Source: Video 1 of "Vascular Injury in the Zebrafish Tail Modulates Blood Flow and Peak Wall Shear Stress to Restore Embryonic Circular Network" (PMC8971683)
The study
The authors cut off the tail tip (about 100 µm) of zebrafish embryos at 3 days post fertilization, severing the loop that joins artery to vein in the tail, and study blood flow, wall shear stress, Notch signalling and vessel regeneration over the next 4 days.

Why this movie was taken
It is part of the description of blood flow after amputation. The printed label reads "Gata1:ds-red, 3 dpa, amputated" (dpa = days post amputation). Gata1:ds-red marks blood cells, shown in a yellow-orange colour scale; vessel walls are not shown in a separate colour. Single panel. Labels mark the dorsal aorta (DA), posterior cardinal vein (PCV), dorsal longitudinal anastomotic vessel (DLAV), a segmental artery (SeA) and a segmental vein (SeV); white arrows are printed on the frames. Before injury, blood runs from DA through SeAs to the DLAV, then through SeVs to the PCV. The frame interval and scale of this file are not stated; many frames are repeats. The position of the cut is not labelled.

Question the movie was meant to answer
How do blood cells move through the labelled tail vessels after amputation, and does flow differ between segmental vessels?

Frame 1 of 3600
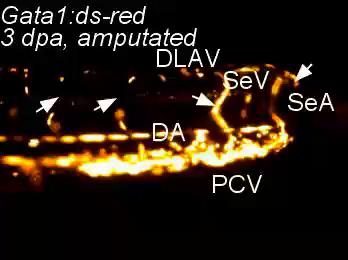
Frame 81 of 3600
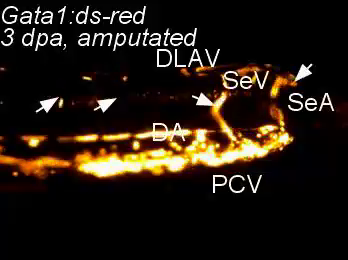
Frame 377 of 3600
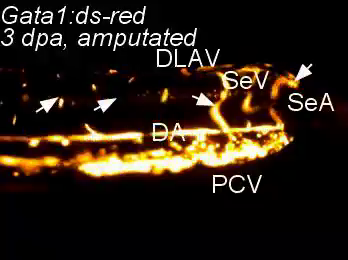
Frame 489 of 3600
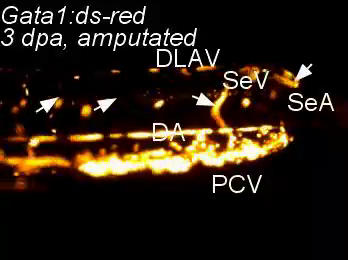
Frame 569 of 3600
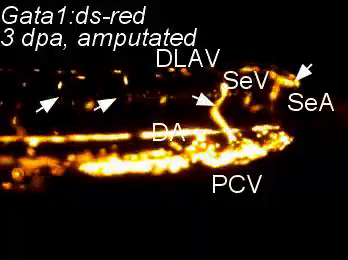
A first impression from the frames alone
A direct artery-to-vein passage exists at the tail tip but creeps, arrests and nearly stagnates while the SeA beside it keeps flowing. Seen: cells creep round the tip until about frame 915, hold still until about 1057, move in bursts, then shift only rarely after about 2290. The adjacent SeA keeps filling and clearing, so the arrests are local. Inference: this may be a remnant or newly reconnected loop whose lumen is about one cell wide. It could also be a remnant that is losing flow and about to be pruned. At 3 dpa, a loop that is connected but not yet carrying useful flow would be a distinct intermediate stage of regeneration. Low or intermittent flow is known in other vessels to favour regression, so the stall may matter for the loop's fate.

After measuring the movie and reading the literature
Blood cells creep around tail stump, then stall
In one fish embryo, three days after its tail tip was cut off, blood cells leaving the artery creep one way around the stump toward the vein, but during the recording this movement dies away to rare small jerks while neighbouring vessels keep flowing.

This is one recording of one fish. There is no vessel-wall or plasma label, so whether the path is an open vessel cannot be shown, and why it stalls is untested.

When the tail loop is cut, blood should turn up the last segmental artery. The first reader saw cells also creeping round the stump toward the vein, then stalling. The pixels agree. With tissue still to about 0.2 px, moving pixels trace a thin arc from the SeA foot round the tip to the ventral margin, with kymograph streaks in one direction. All 141 nonzero steps were forward; a static control gave about zero. Mean advance fell from 0.50 to 0.018 px per step, levelling off at 107 px with many arrests, not one. Of 6 late jumps profiled, 4 clearly moved inlet and ventral limb together.

The stall is mainly local. SeA, SeV and distal aorta changed motion by about 15% or less while advance fell about 28-fold, but SeA and aortic signal fell 14-22% and a nearby vessel dipped 26%. Advance was unrelated to SeA motion (rho 0.03), modestly related to foot motion (0.45).

Does the path reach the vein? Of 18 streaks, 11 were followed to arc 69, all starting by frame 919; none of the later 7 got there. Motion there also tracks advance (rho 0.40). Against this, the tracker favours forward steps, far-limb shift was always small, and early signal gain in the wide region equals estimated inflow, as in a filling pocket. I hold a narrow channel at 60%, a pocket at 25%.

Packing of cells in the far limb could explain the stall: that limb slows first and partly brightens. But its signal later falls, so I give packing about 35%. Remnant, new loop or pruning cannot be told apart; falling flow precedes pruning elsewhere, but this fish's fate is unseen.

None of 4 other movies shows it, and none is a 3 dpa blood-cell movie: the uncut loop streams, the 2 dpa join is unresolved, the 4 dpa dorsal loop flows.

The paper calls the loop severed, measures segmental vessels only, and its figures that I viewed show stump endothelium, not its flow. Nearest is red-cell occlusion in intact trunk vessels.

Verdict: a real, measurable, mainly local stall in one fish, and a new case of a known kind.

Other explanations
1. Blind or leaky pocket at the stump filling with cells, about 25%. For: saturating one-way entry; early signal gain equal to estimated inflow. Against: 11 early streaks followed to arc 69; gain along the thin path itself is only 1,234 against 4,197 inflow per px width; the region later loses signal while still receiving some cells. Not excluded.
2. Regressing remnant, or a new loop about to be pruned or widened, about 10% as the main account. For: low, variable, falling flow precedes pruning elsewhere. Against: no later view of this fish; untested.
3. Slowing of the whole circulation, under 5% as sole cause. Three neighbours changed motion by about 15% or less, but SeA and DA signal fell 14-22% and one segmental vessel dipped 26%, so a falling drive may contribute.
4. Drift, pulsation, resident cells or splices, under 2%: 0.2 px registration, 0 of 141 backward, static control zero, neighbours moving through arrests.

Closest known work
Nearest: PMC5747476 (opened, passages): red cells transiently block narrow trunk vessels and raise resistance; the DA joins the PCV at the tail. Same animal and principle; differs in being intact 4 dpf fish. Left as new: a creeping, stalling tip path at 3 days after amputation, in one fish.
PMC8971683 (opened): same movie; rerouting to SeAs and a later DLAV-PCV loop, not the tip path.
PMC3419171 (opened, passages): low, variable flow falls irreversibly before brain-vessel pruning; often bidirectional, no injury; here one-way, fate unknown.
PMC3795766 (opened, passages): eye vessel minimally perfused before regression.
PMC13234416 (opened, passages): red cells gather at larval fin wounds at 6 h, decline by 24 h, vein loop uncut.
PMC4401649, PMC8977097, PMC10721208: search openings only, not opened.

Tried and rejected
Drift or pulsation. General slowing as sole cause. First SeA path misplaced, redrawn along the SD ridge; its top still zigzags, so region measurements are preferred. Heartbeat time base: no clean period. Inlet plug: inlet change and advance co-vary (r 0.76), but the inlet is part of the path and the 919-1057 arrest has a mostly dark foot. Brightfield DA-to-PCV lag at 2 dpa weak (maximum 0.35), gap near background. Signal balance: path-only storage favours exit, wide-region storage favours a pocket, and later losses fit neither simply; inconclusive. My first report gave packing as part of the main explanation; late falls in far-limb signal made me separate it and lower it.

